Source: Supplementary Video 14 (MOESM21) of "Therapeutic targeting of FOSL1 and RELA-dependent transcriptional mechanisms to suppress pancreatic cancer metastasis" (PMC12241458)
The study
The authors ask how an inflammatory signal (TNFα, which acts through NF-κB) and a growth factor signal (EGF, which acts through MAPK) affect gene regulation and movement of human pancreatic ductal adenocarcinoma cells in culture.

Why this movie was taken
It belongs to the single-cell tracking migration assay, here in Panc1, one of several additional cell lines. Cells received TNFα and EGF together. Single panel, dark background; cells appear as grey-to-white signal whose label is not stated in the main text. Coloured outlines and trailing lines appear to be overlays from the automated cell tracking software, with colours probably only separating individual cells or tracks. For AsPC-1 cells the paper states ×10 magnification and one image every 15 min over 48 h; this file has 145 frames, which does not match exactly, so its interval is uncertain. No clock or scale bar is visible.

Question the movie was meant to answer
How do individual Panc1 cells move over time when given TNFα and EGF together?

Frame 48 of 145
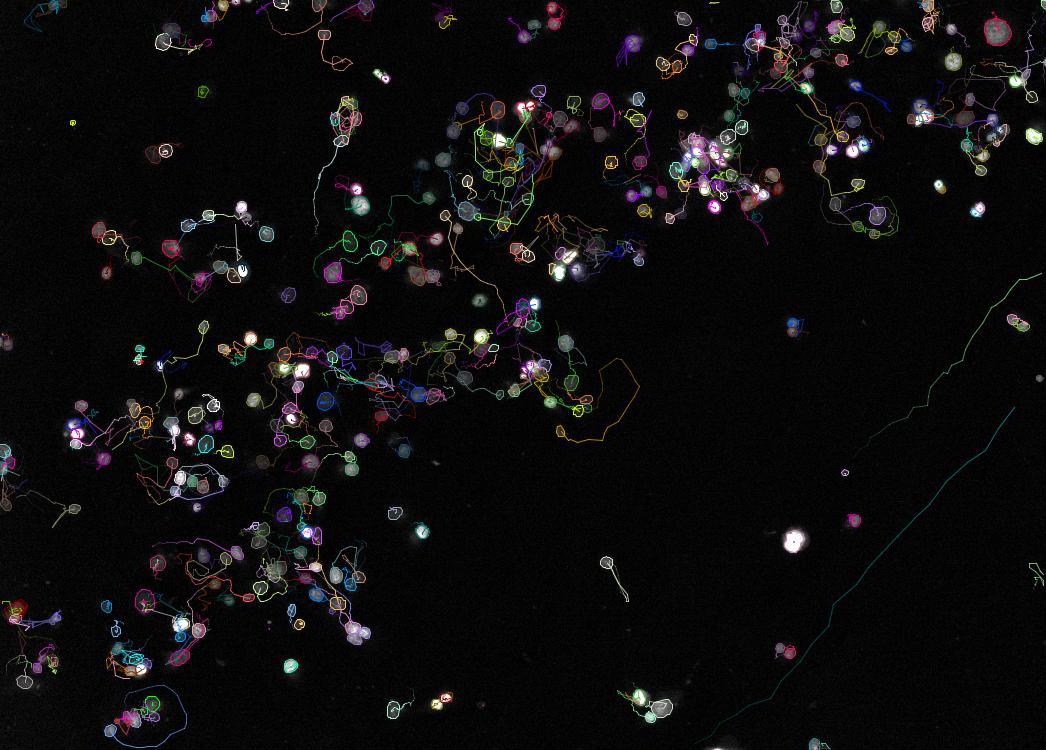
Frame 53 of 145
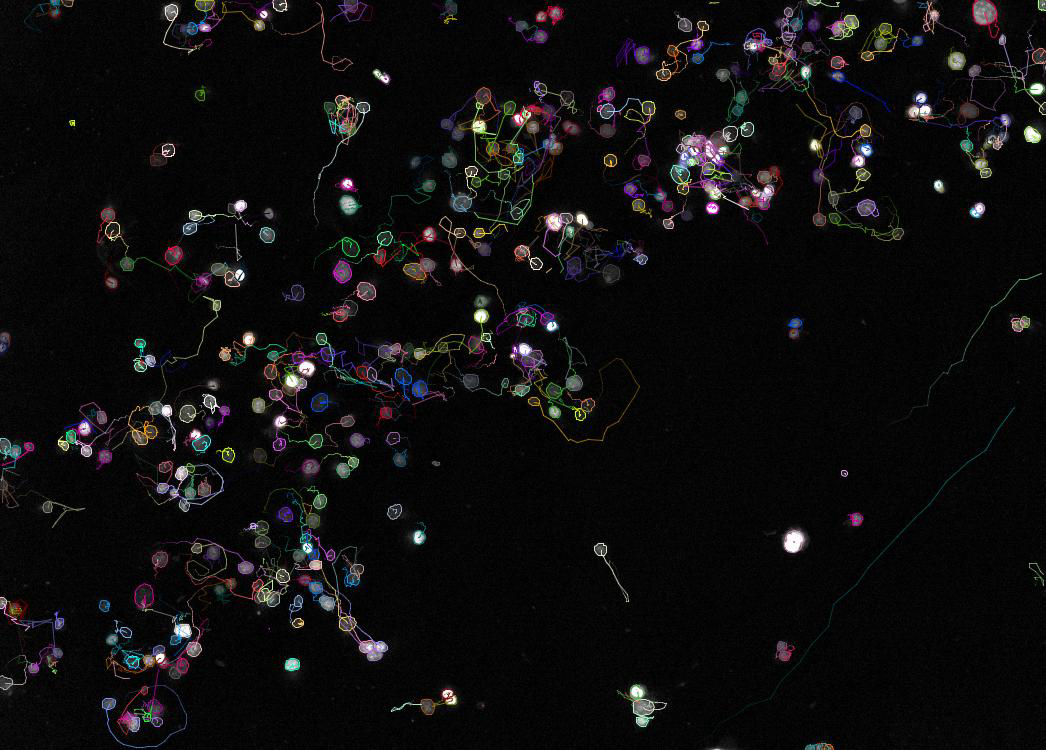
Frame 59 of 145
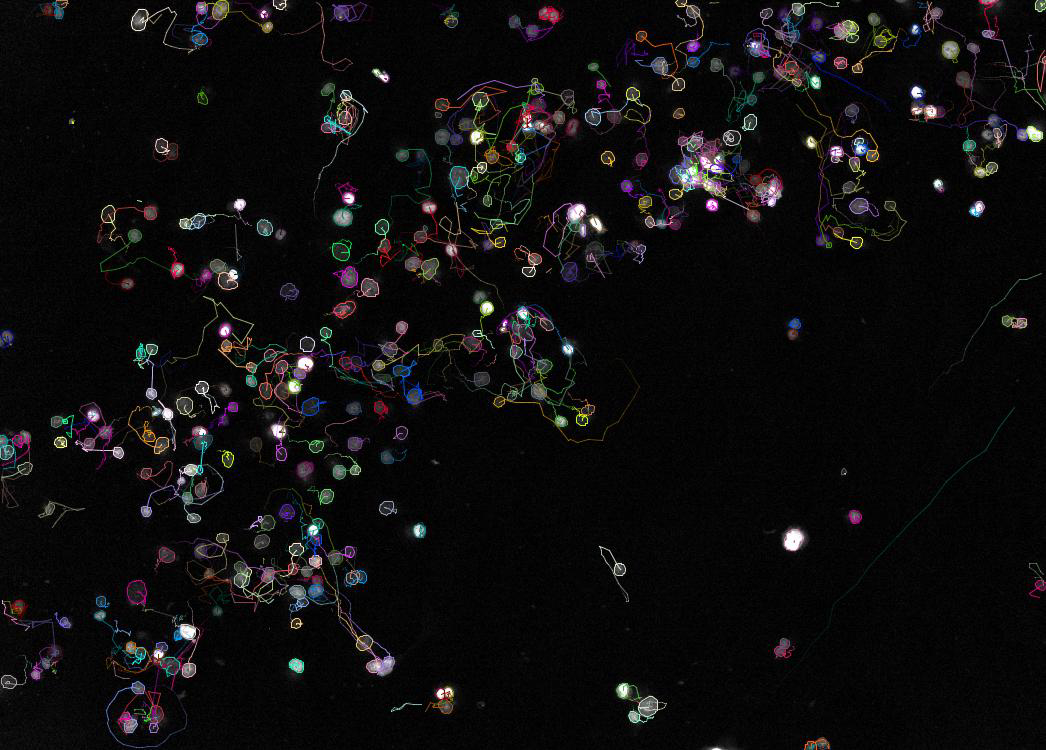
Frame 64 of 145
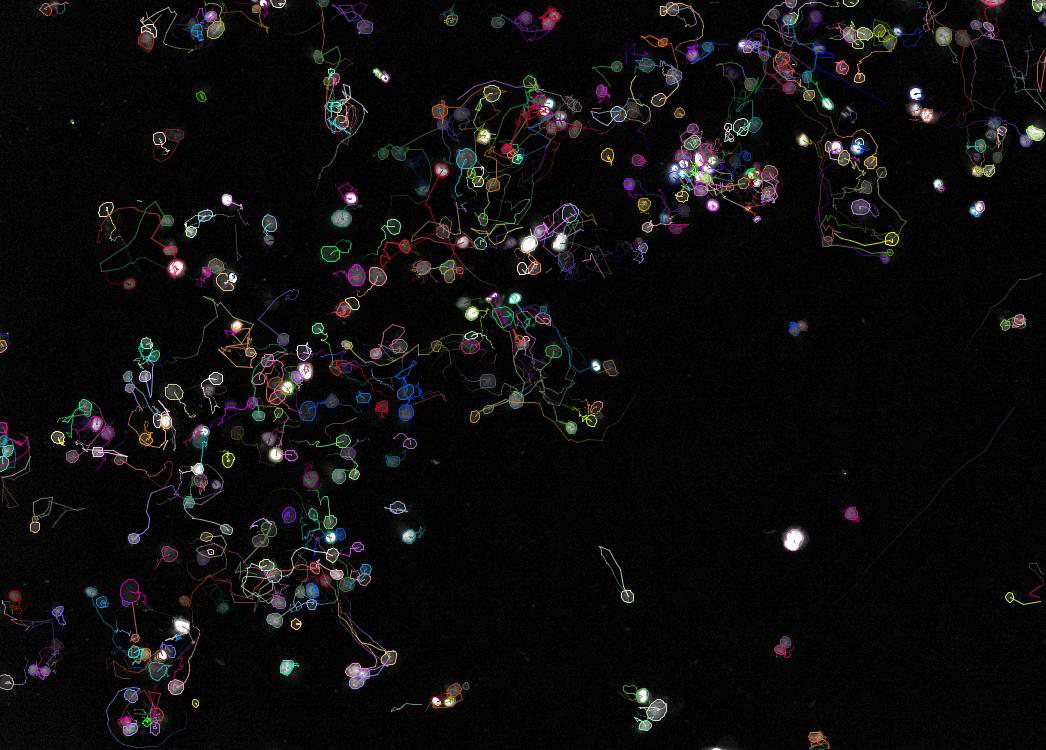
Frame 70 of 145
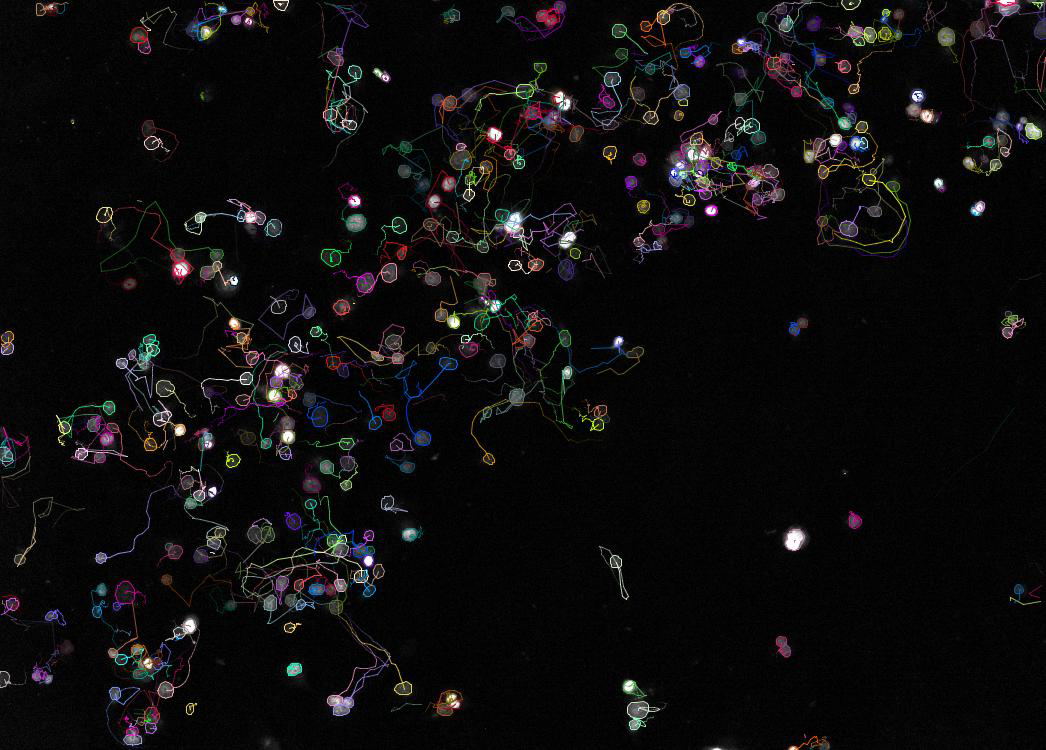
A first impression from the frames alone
Three touching nuclei travel abreast through a run, a reversal, nested arcs and a return. Seen: the three stay in contact and order for about 70 frames, reverse within about one frame, trace nested arcs and re-enter the island, while a dimmer follower separates. Everything else in the field moves mostly singly. Inference: one broad multinucleated cell with a single front is the simplest reading; a tightly adhering trio is the alternative. If it is one cell, it is among the most sustained movers here, so multinucleation need not impair motility and would count as three correlated tracks in the statistics.

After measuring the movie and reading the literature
Three touching nuclei travel together all movie
In one movie of stimulated pancreatic cancer cells, one group of three touching nuclei runs, turns back, loops and re-enters the crowd without visibly parting, which suggests a single fast three-nucleus cell, although no cell edge is visible and a tightly stuck family of three cells remains possible.

First, what could not be tested: only nuclei are labelled, so whether the three share one cell is not settled. This is one trio in one movie; it was not seen in the two vehicle movies scanned (Panc1, AsPC-1), and one field per condition says nothing about treatment.

The movement itself is real. Over frames 28-112 neighbouring nuclei stay about 14 px apart and the longer link never exceeds 19.4 px. They turn together, with direction agreement highest at lag zero (0.93-0.97). The reversal at frames 72-74 takes two to three frames while the rest of the field shows no jump. The triangle opens into an ordered row, broadside to travel for part of the return only.

Neighbours in this culture rarely keep hold of each other when they move. Of touching pairs with a nucleus moving at least 25 px in ten frames, 126 of 654 still touch afterwards, and 71 of 276 in vehicle; for the trio it is 38 of 40. The trio was hand-tracked and chosen for being cohesive, so this shows that it is unusual, not how unlikely.

By eye the three are together from frame 1, beside a neighbour that divides while they do not, and leave the island again by frame 144; crowding at frames 15-23 and 116-120 weakens identity.

I favour one trinucleate cell (about 60%). A bound family of three cells (about 33%) is serious: about 8% of other touching triples match as well in brightness, one nucleus is dimmer, the nuclei swing round one another, and cohesive doublets and quadruplets of another line rotate and reverse abruptly.

The unit is fast but not unique. It averages 6.5 px per frame against a median of 3.0 for long automatic tracks. Its typical ten-frame displacement is exceeded in 5% of other windows, and 175 of 932 tracks reach it at least once. If frames are 20 min apart and the field about 1,750 um wide, both inferred, the median is about 0.25 um/min, matching Fig. S2F, and the trio about 0.54; the methods say 15 min.

The paper follows nuclei and, in the text, Fig. 2 and Fig. S2 read, does not mention multinucleated cells. If this is one cell, it adds three correlated tracks, with identity swaps, among hundreds; the likely effect is small but was not computed. Motile giant cancer cells are known, though slow and drug-linked. The authors' brightfield images could settle it.

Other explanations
1) Tightly adherent trio of sister or neighbouring cells, about 33%. For: cohesive MDA-MB-231 doublets and quadruplets stay together, rotate and reverse abruptly (PMC8491951); similar brightness fits a clone; the changing arrangement. Against: other Panc1 neighbours that move usually part within 10 frames (126 of 654 still touching); quadruplets in that paper often swapped places, whereas the row order here held.
2) A binucleate cell with one attached cell, about 5%. For: the dimmer third nucleus. Against: it turns at the same time as the other two.
3) Passive carriage by an unlabelled or different cell, about 1%: not testable here.
4) Tracking or display artefact, stage jump or splice, about 1%: the grey nuclei themselves move and the rest of the field does not jump.

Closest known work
Nearest: PMC6085392 (opened at selected passages): giant, often multinucleated, MDA-MB-231 cells under paclitaxel migrate more slowly but more persistently. Same: large or multinucleated cancer cells remain motile and persistent. Differs: breast, drug-selected, slow; here pancreatic, no cytotoxic drug, faster than the median.
PMC10338627 (opened at selected passages): cisplatin-induced polyaneuploid PC3 cells travel less accumulated but more net distance. Here the trio had a long path but low net distance over 85 frames, so the net-distance pattern is not the same.
PMC8491951 (opened at selected passages): cohesive MDA-MB-231 doublets and quadruplets rotate, reverse and swap positions; the closest match for the rival reading.
PMC5923373 (opened, searched for migration and motility, no match): commentary on multinucleated giant cells.
PMC11755469 (abstract only): nuclear dye alone can mistake neighbours for one binucleate cell, the ambiguity here.
Left as new: one long single example in Panc1, moving fast, unproven as one cell.

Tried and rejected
Automatic three-body trackers lost the trio after frame 58 and frame 79; later numbers were discarded and replaced by hand keyframes with snapping, whose poor stretch at frames 114-117 and after 128 was left out. Formation from the bright mitosis at frames 13-15 rejected: three touching nuclei are there in frames 1-12, and both bright daughters emerge separately by frame 25. Break-up on re-entering the island rejected by eye: three nuclei come out and leave together to frame 144. Stage jump or splice rejected. Second moving group at frames 121-139 is a bright rounded clump with a dim nucleus, not a clean trio. The first brightness test against random triples (CV 0.11 against 0.41) was too easy and was replaced by touching triples. A claim that the trio is the fastest mover was rejected: one automatic track is as fast (6.55 px/frame), 175 of 932 tracks have at least one 10-frame window above the trio's median, and 3 exceed its maximum (link errors inflate these counts).

